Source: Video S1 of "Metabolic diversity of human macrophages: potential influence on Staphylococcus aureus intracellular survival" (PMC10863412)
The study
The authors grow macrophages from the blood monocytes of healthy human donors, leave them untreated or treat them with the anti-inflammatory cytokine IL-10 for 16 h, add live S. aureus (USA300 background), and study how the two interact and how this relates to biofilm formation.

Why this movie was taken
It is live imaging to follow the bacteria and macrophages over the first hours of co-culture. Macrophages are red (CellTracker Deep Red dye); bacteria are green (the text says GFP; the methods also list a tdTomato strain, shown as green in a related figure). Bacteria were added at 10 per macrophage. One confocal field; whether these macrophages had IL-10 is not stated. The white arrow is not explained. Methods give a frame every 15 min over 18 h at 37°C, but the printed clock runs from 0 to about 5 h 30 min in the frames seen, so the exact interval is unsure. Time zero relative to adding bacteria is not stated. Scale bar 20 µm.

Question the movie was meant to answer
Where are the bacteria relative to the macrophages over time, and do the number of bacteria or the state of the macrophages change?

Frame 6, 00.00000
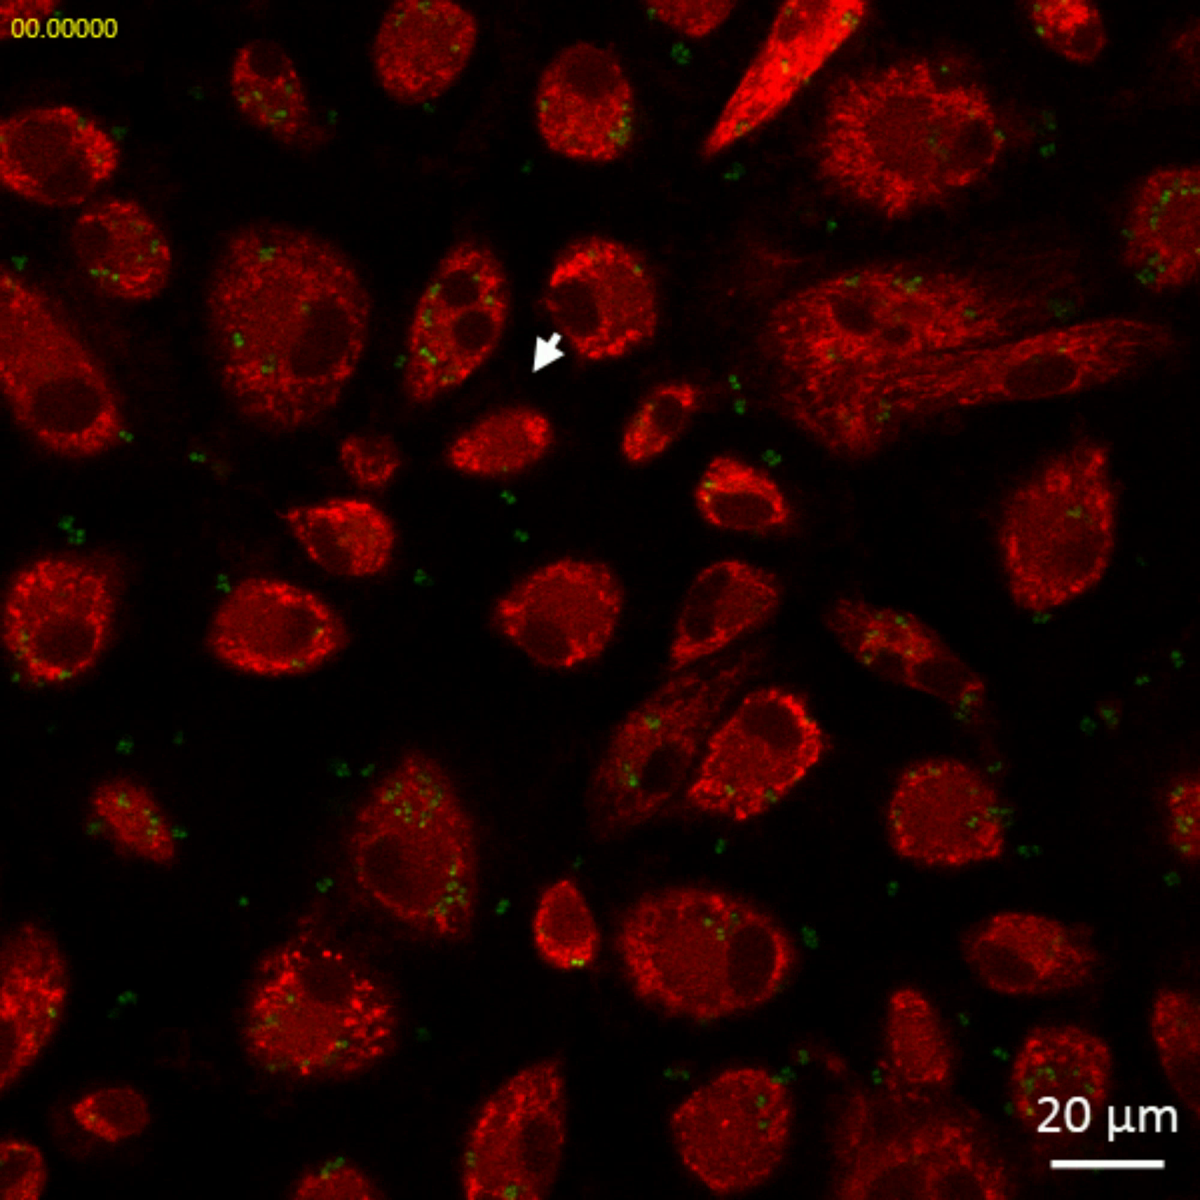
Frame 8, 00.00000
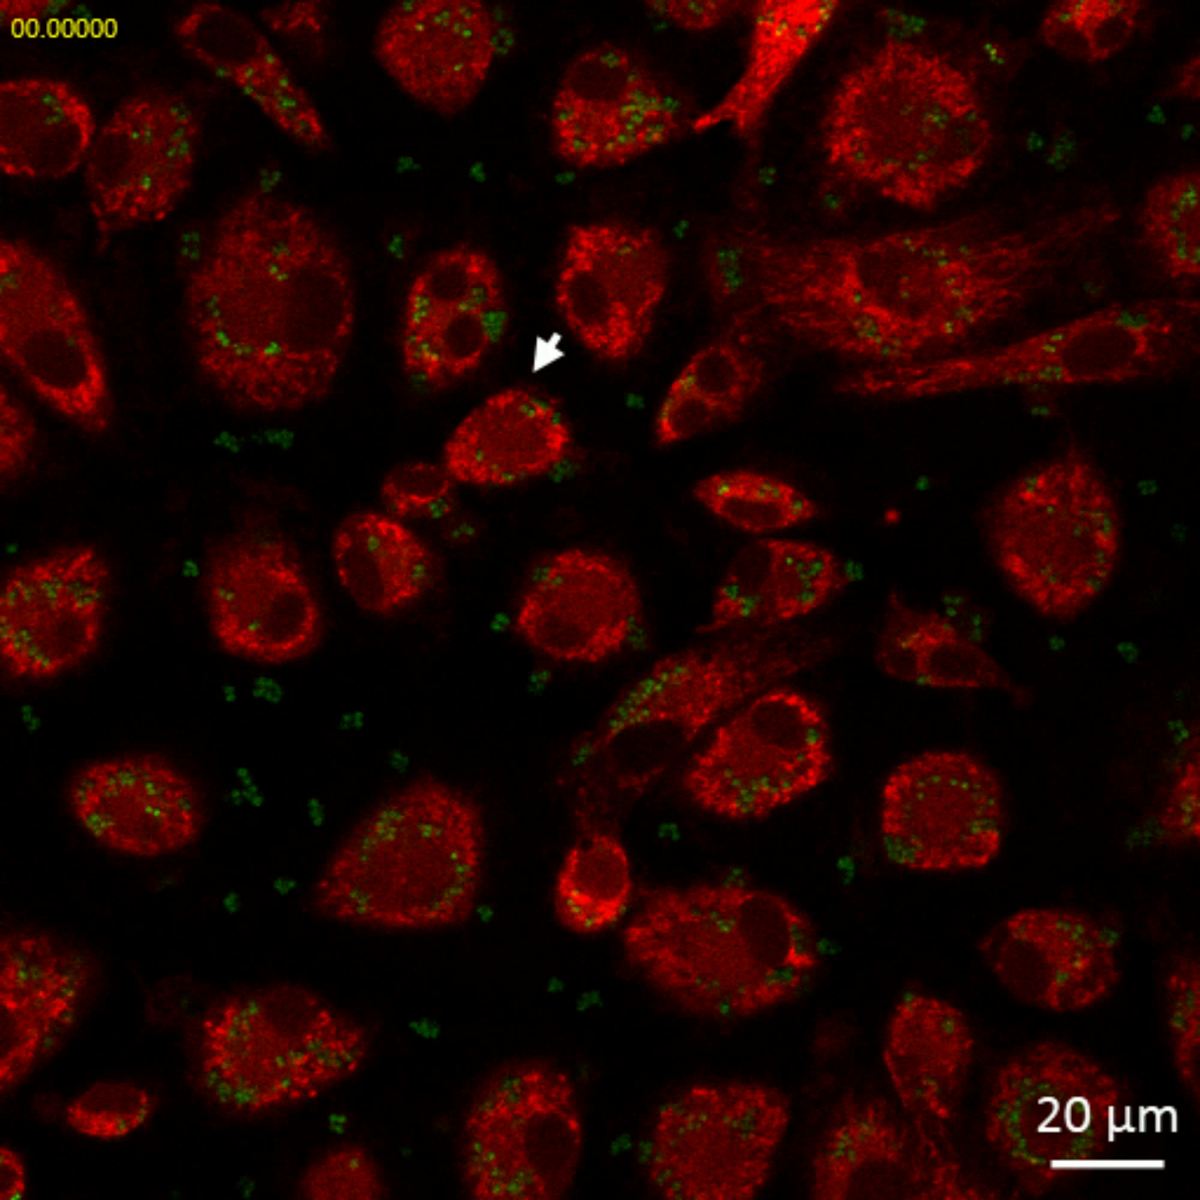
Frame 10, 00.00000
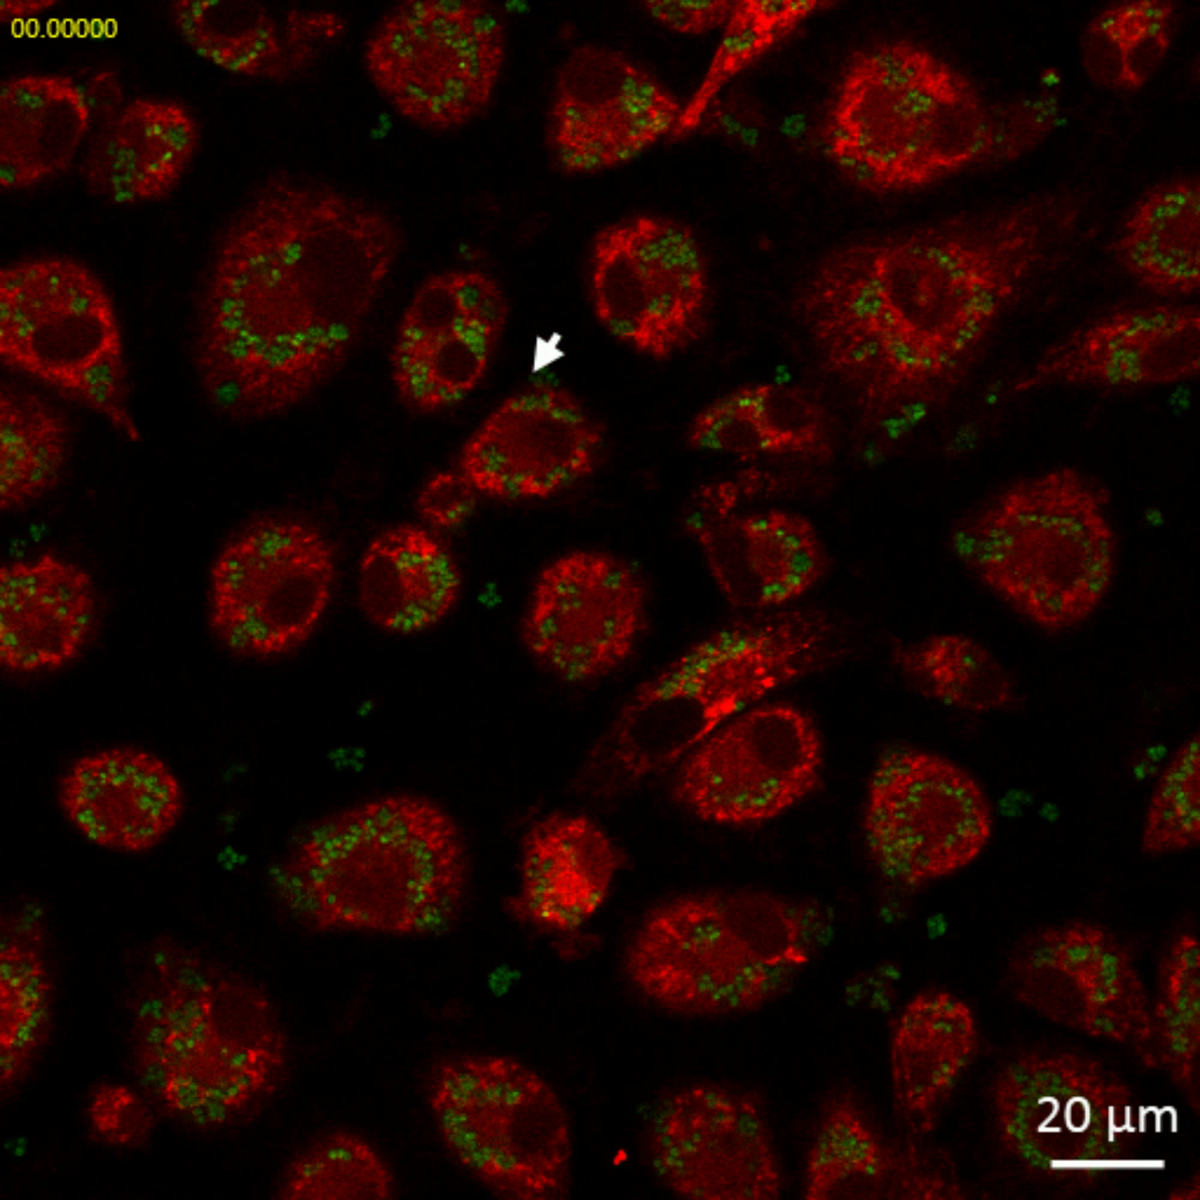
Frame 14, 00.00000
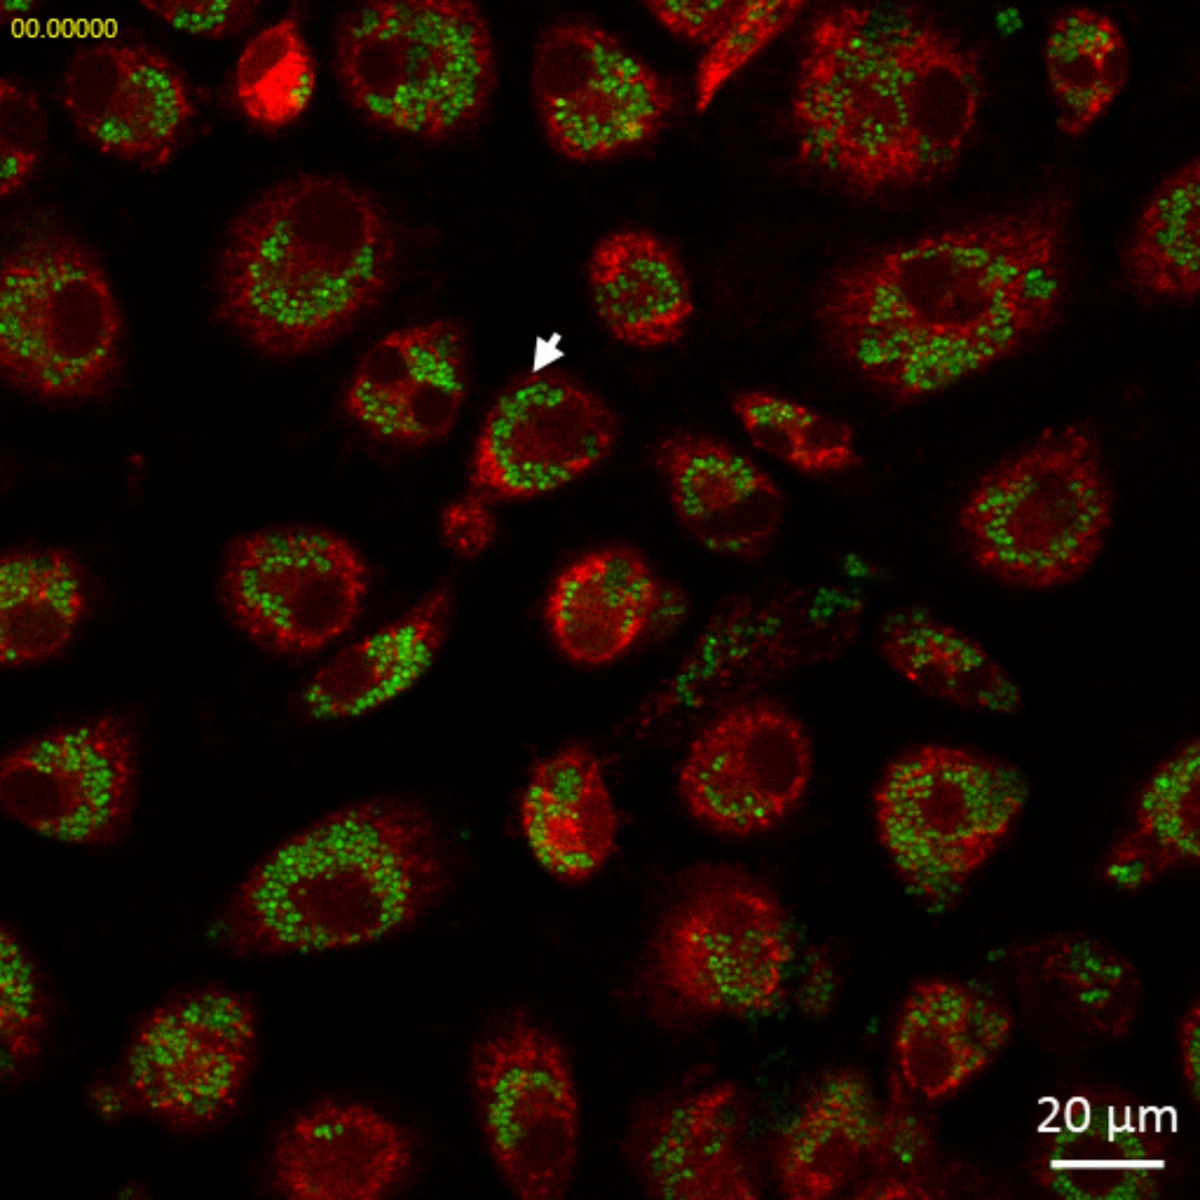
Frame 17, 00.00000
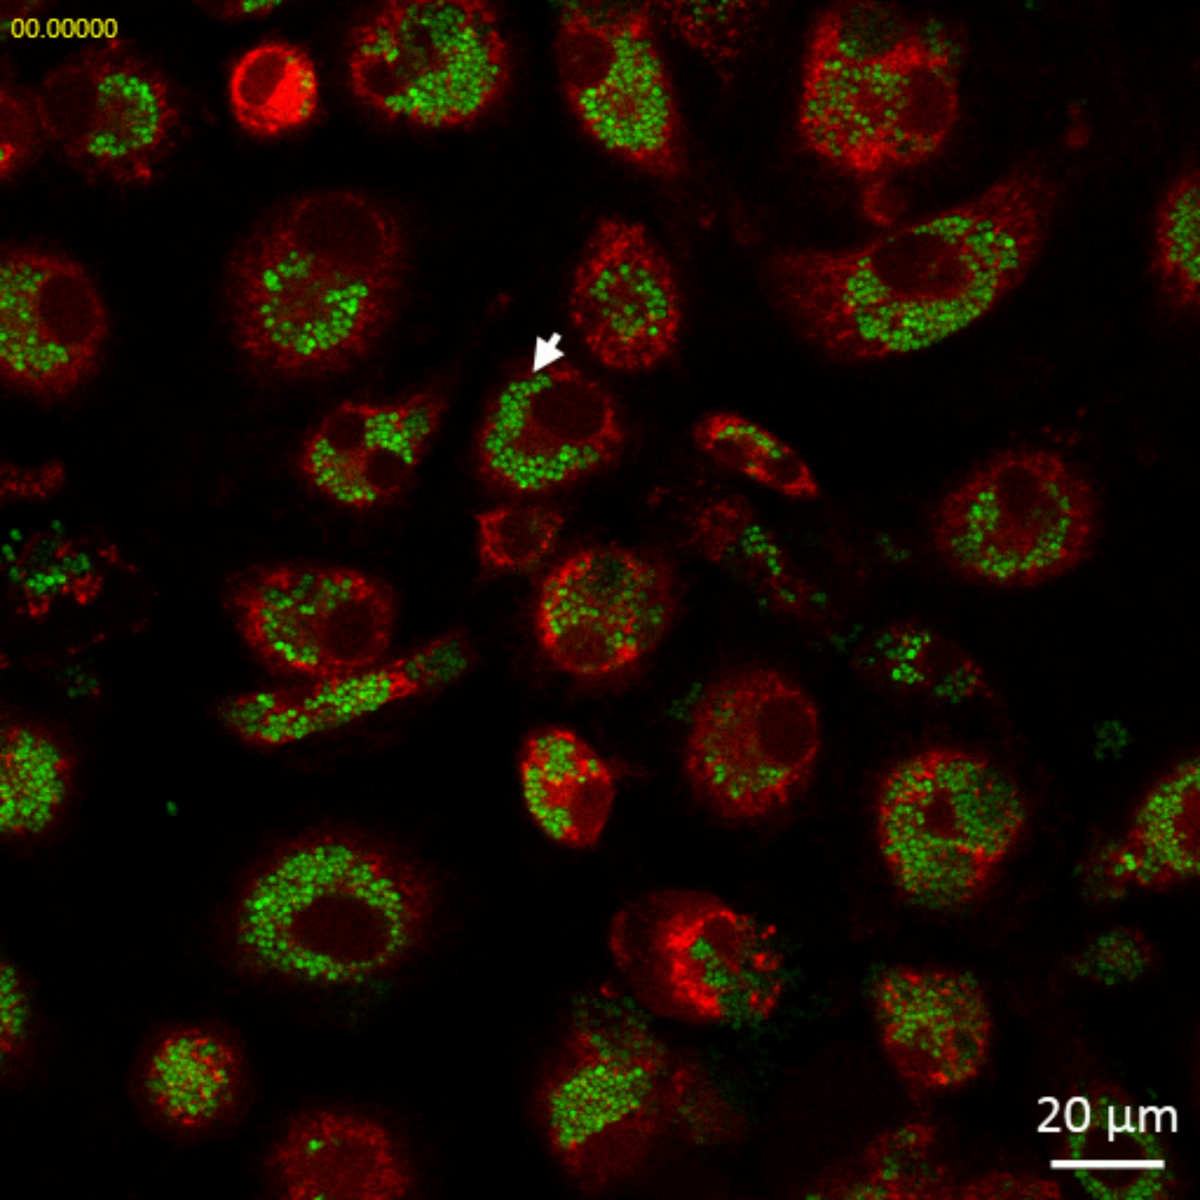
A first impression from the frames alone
Extracellular S. aureus changes from compact packets before uptake to dispersed singles and pairs after host-cell failure. Seen: in frames 6-12 free cocci mostly sit in tight tetrads or packets, including in open gaps. From frame 22 on, free cocci spread as separate singles and pairs over the same kind of gap, although far more are present. If division alone fed both populations, packets should dominate again. Inference: cocci that have passed through macrophages may separate differently (autolysins, surface changes), agr-regulated surfactants may disperse them, or they may be released singly and then hardly divide. The notes describe numbers and location but not this change in grouping, which bears directly on aggregation and biofilm onset.

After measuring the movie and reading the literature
Staph outside macrophages: packets early, scattered cells later
In one movie, about half of the free staphylococci seen before macrophages cleared them sat in small tight packets, but when the macrophages failed and bacteria reappeared outside, only about one in eight did; why is not tested.

First the limits: this is one field of one movie in one optical plane. Bacteria alone over the same hours, z-stacks and mutants are needed to find the cause, and none is available.

The change in grouping is there, in a narrower form than first written. Free staphylococci begin as singles and pairs and become tetrads and small packets by frames 6-8. In frames 7-11 about half of detected free cocci (199 of 406) are in groups of three or more; in frames 21-23 about 12% of 526 are, and in frames 24-28 21% of 2,424, where chance crowding alone gives about 14%. At frame 8, 13 of 49 groups have three or more members; at frame 23, 9 of 216. All 8 usable tiles at frame 23 are low, against 1 of 5 at frame 8. The contrast is firm for frames 21-23. It weakens later: with a wider link, frames 24-28 are nearly as grouped as early ones, in loose strings and patches. A strict detector also hides it by breaking up early packets.

The early packets are ordinary: wild type in exponential broth is reported as mostly clusters of four. Clearance by macrophages then removes nearly all free bacteria. In the one rupture that could be followed cleanly, single cocci and pairs come out; other failing cells leave blurred patches. So the simplest account is that two populations with different growth histories are being compared.

That account has a weak point. In the upper gap the count doubles from frame 23 to 25, near the early rate, before it levels off. Either cocci keep arriving, or they divide for a while without making packets. The latter would fit a change in separation or stickiness. One packet not seen inside a macrophage loosens between frames 17 and 19, which suggests a factor in the medium, but it is a single case with a red tint and unknown history. Bacteria inside macrophages are less grouped than those outside at frame 7, but not at frame 6 and hardly at 8-10, so an effect of passage through the cell has little support.

The paper describes replication, lysis, release and later biofilm, not grouping. Its 24 h image shows dense growth beside scattered dots, without comment in the passages read. Dispersed cells increasing in stationary phase are known from liquid culture. What remains new is the paired measurement before uptake and after host failure. I rate it a real but modest new case of a known kind, mechanism untested.

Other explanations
1. Field-wide loosening about frames 17-20 (surfactant, enzymes or host lysate), about 22%. For: 1 of 1 followable packet not seen inside a macrophage is compact at frame 17 (RMS radius 14.5 px), 18.1 at 18, 28.7 at 19; late spread without packets despite a count doubling. Against: one packet, 7-16 spots, nearest-neighbour distance not steadily rising (10.4, 12.5, 9.2, 10.3), red-tinged at frame 18 so possibly touched by a cell, and absent from the plane at frame 16, so its history is unknown.
2. Passage through a macrophage changes later separation of daughter cells, about 13%. For: at frame 7 fewer cocci in groups of 3+ inside (0.21 of 268) than outside (0.45 of 103); doubling in frames 23-25 gives loose arcs rather than packets. Against: at frame 6 the shares are equal (0.14 v 0.13), at 8-10 nearly so; separate phagosomes or depth give the same picture.
3. Section or selection artefact, about 20%: late packets above the plane, or a low-sensitivity effect. For: single plane, dependence on threshold and on link length, thick biofilm at 24 h. Against: brightness is similar (45 v 37-55) and both kinds are sharp in the same gaps.

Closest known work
PMC3409170 (opened in passages), nearest: wild-type UAMS-1 in mid-exponential broth is mostly clusters of 4, some of 8. Same as early packets; no macrophages.
PMC3399816 (opened in passages): S. aureus grows in small clusters of 5-20; in aggregating strains the dispersed fraction rises in stationary phase. Same direction; other strains, PIA aggregates. An agr mutant aggregated less, against a simple agr-dispersal model.
PMC4778410 (opened in passages): THP-1 video, clumps fill the cell, are released, then expand logarithmically outside. Same release; no grouping in passages read.
PMC9867732 (opened in passages): intracellular masses then lysis; no separation measure.
PMC4244807 (opened in passages): review of PSM dispersal of biofilm; mechanism for rival 1 only.
Left as new: the side-by-side measurement, in one macrophage co-culture, of free-cell grouping before uptake and after host failure.

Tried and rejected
- My first statement that upper-gap counts rise slowly and then fall: rejected. At a low threshold they double in frames 23-25 and then level; the fall was loss of dim spots.
- Higher late density as the cause: it raises chance grouping late, so works against the contrast at 12 px.
- Splice or focus jump at the clock change: shift about 2 px, no sharpness jump.
- Cell-size change: spot area confounded by merging; dropped.
- Following packets through uptake: early frame matching is no better than chance (views 9, 14).
- Reader's premise that packets must dominate again if division feeds both: open. It would not apply once division stops, but the frame 23-25 doubling keeps it partly alive.

